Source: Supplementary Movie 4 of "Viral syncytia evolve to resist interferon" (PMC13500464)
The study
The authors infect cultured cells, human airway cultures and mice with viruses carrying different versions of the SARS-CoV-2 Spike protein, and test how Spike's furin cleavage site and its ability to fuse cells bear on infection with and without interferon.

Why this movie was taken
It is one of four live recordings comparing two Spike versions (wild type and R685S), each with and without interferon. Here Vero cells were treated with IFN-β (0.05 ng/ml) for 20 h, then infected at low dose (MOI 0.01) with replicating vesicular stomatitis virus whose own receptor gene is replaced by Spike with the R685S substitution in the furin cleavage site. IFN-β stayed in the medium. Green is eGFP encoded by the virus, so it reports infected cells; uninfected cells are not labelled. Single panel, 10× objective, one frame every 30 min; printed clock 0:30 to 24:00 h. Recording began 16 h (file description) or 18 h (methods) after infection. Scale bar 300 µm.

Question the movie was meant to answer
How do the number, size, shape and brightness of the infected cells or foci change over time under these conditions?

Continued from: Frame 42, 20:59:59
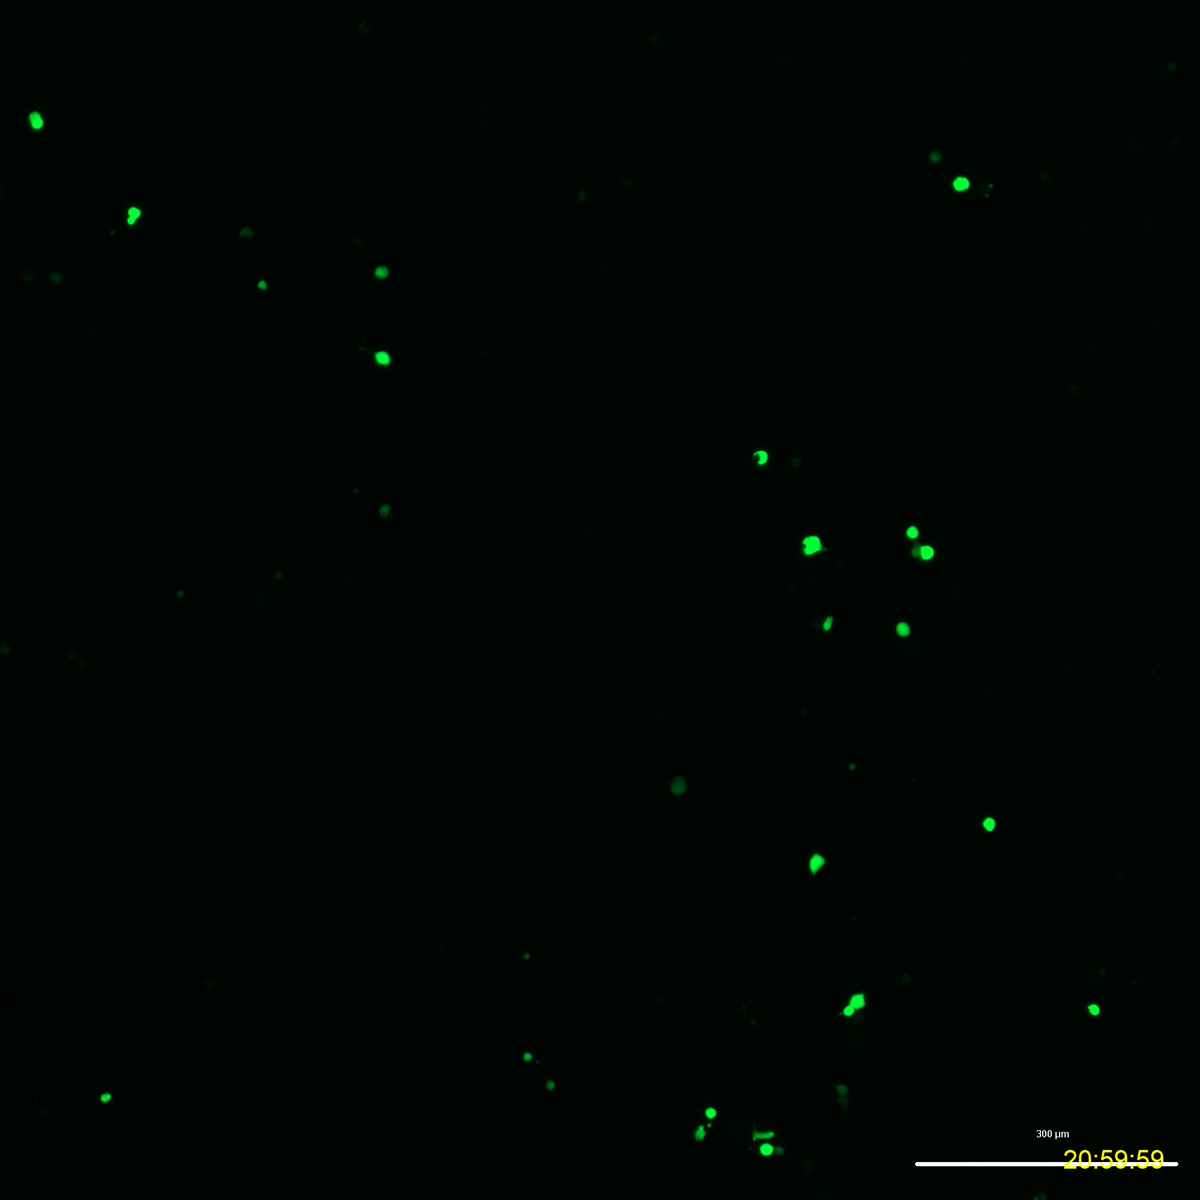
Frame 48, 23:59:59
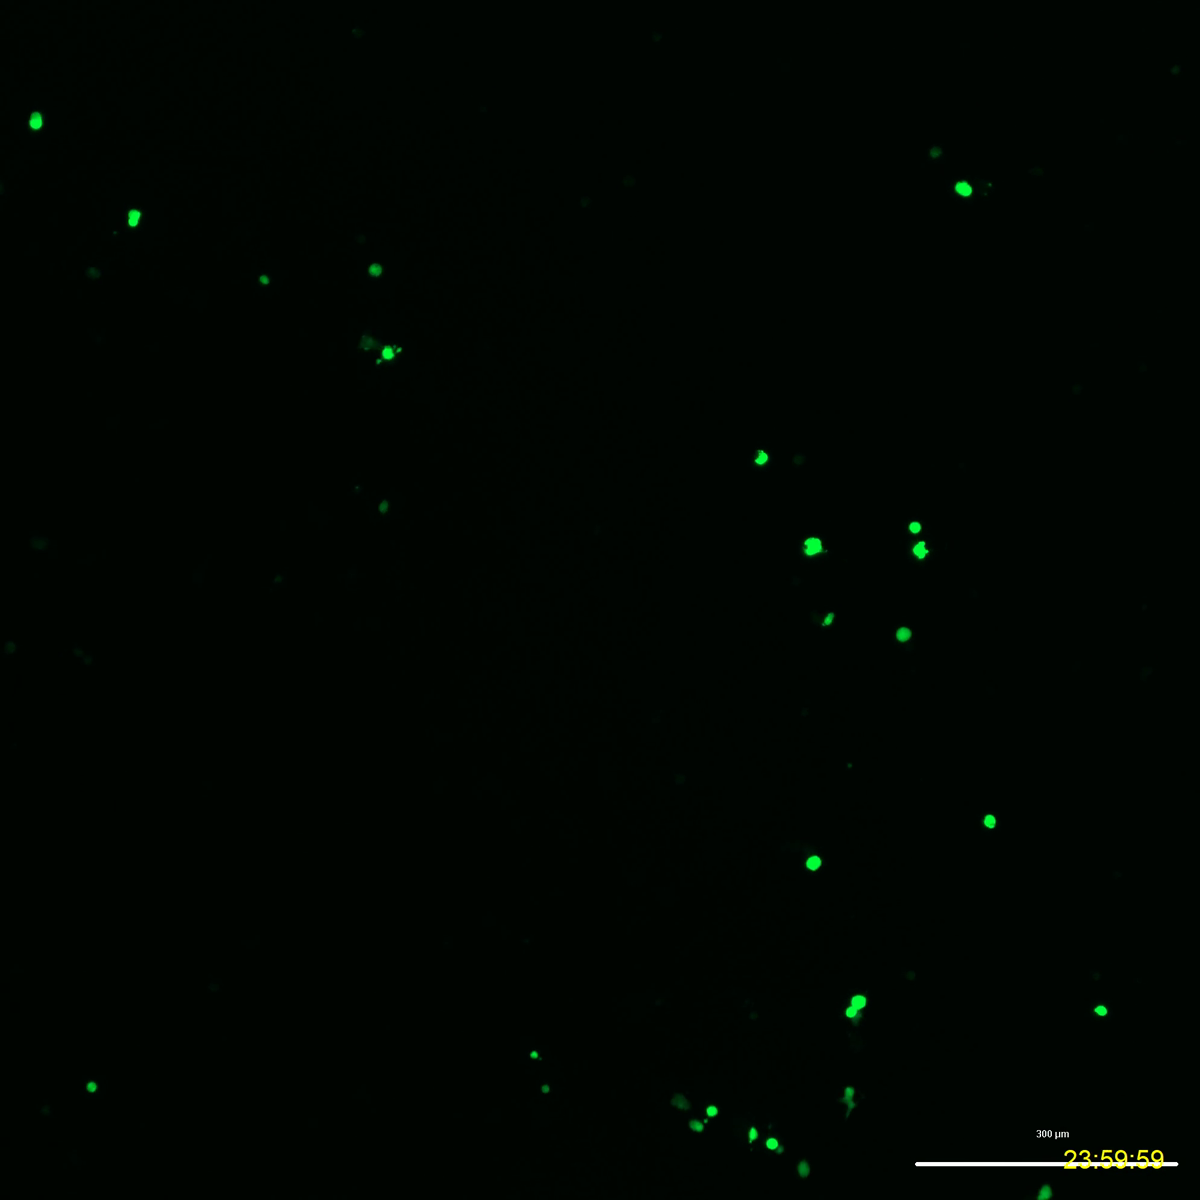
Local spread picks up slightly at the end, but still only one cell at a time. The faint cell between the touching pair and the bottom cluster nearly triples its eGFP and shows a branched outline, supporting new infection. Cells below the cluster and at the bottom edge brighten steadily, another emerges beside the cluster, and the one beneath the pair stays very dim. Most lie near older infected cells, which fits short-range virion transfer past an incomplete IFN-β block.

Death continues. The dim central cell stays stable, then drops to a trace within half an hour, fitting eGFP leakage. The lower-central cell rounds up, while the upper-left, formerly angular cell and one of the right-hand pair abruptly sprout projections or fragments at the last frame, probably apoptotic. A spread cell beside the former gained eGFP gradually from about 21:30, well before that fragmentation. It is therefore probably a new infection rather than a recipient of the dying cell's eGFP.

The touching pair still shows a notch. By 24 h, roughly 30 clearly positive bodies remain of about 60, with no plaque or evident syncytium. This recording alone cannot separate IFN-β's and R685S's contributions.

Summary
The virus makes eGFP as it expresses its genome, while added IFN-β probably restrains it and R685S probably limits Spike-driven fusion. At 0:30, about 60 infected Vero cells are scattered, mostly as single cells of varied brightness. By 3:30 many spread cells have rounded, consistent with VSV disrupting the cytoskeleton and host gene expression. Faint cells then gain eGFP near the loose group (2:00–5:00) and bottom centre (5:00–10:00), which suggests short-range virion transfer, although delayed expression from the inoculum is possible. From about 10:00, infected cells disappear faster than new ones appear, by fading, abrupt dimming, fragmentation or outright vanishing. Late-infected cells, such as the tapered and branched ones, brighten and contract through 15:00–18:00. The touching trio loses two cells one at a time (18:00–21:00) while the third stays bright, arguing strongly against fusion. From about 19:00, several cells emerge one by one near older infected ones at the bottom, but no plaque or evident syncytium forms.

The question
For this condition, the movie answers clearly on the overall trend. Clearly positive bodies hold near 60 until about 9:00, then fall to about 30 (24:00), with more detectable as faint remnants. Positive bodies stay near single-cell size, and local groups remain loose. Shapes shift from spread or spindle to round, then often lobed or fragmented (0:30, 3:30, 24:00). Brightness diverges: individual late infections brighten (10:00 to 15:00), while older cells dim or vanish. It answers only partly on true infection number, because drift, detachment and eGFP leakage change the counts and uninfected cells are invisible. The paired recordings, one field each and assuming equal display settings, help apportion the restriction. R685S without IFN-β starts with at least 435 positive bodies and rises beyond 700, still at single-cell size, so IFN-β is needed to hold this virus down. Wild-type Spike with IFN-β starts near 70 bodies, as here, but forms large merged ones up to about 16,000 µm² and its positive area grows over threefold, whereas here the area roughly halves. R685S therefore appears to remove a fusion-linked spread that persists under IFN-β.

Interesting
First, infected cells differ greatly in survival after rounding. One right-hand cell remains round and bright from 0:30 to 24:00, while others drop to remnants within half an hour. Death programme or viral load may differ. I am confident of the contrast, not its cause; a membrane-impermeant DNA dye, a caspase reporter and faster imaging would test it.

Second, late infections concentrate at bottom centre while most of the field gains few. Neighbouring cells there may respond weakly to IFN-β, or receive more virions. My confidence is moderate; an interferon-response reporter, a receptor-blocking antibody added during imaging and repeat fields would separate these.

Third, the tapered cell becomes eGFP-positive within half an hour (by 9:30) as its bright neighbour shrinks, and about nine-tenths of the neighbour's measurable eGFP is recovered. Other new cells gain eGFP several times more slowly. Limited fusion or uptake of the dying cell fits better than coincident infection, unless the round cell spread flat again; its eGFP later more than triples, so it expresses virus. In other work, furin loss reduced but did not prevent TMPRSS2-dependent fusion, whereas mutating the whole multibasic site prevented it (PMC7861537). My confidence is moderate for transfer and low for fusion; membrane and nuclear labels, differently labelled cells and a fusion inhibitor would help.

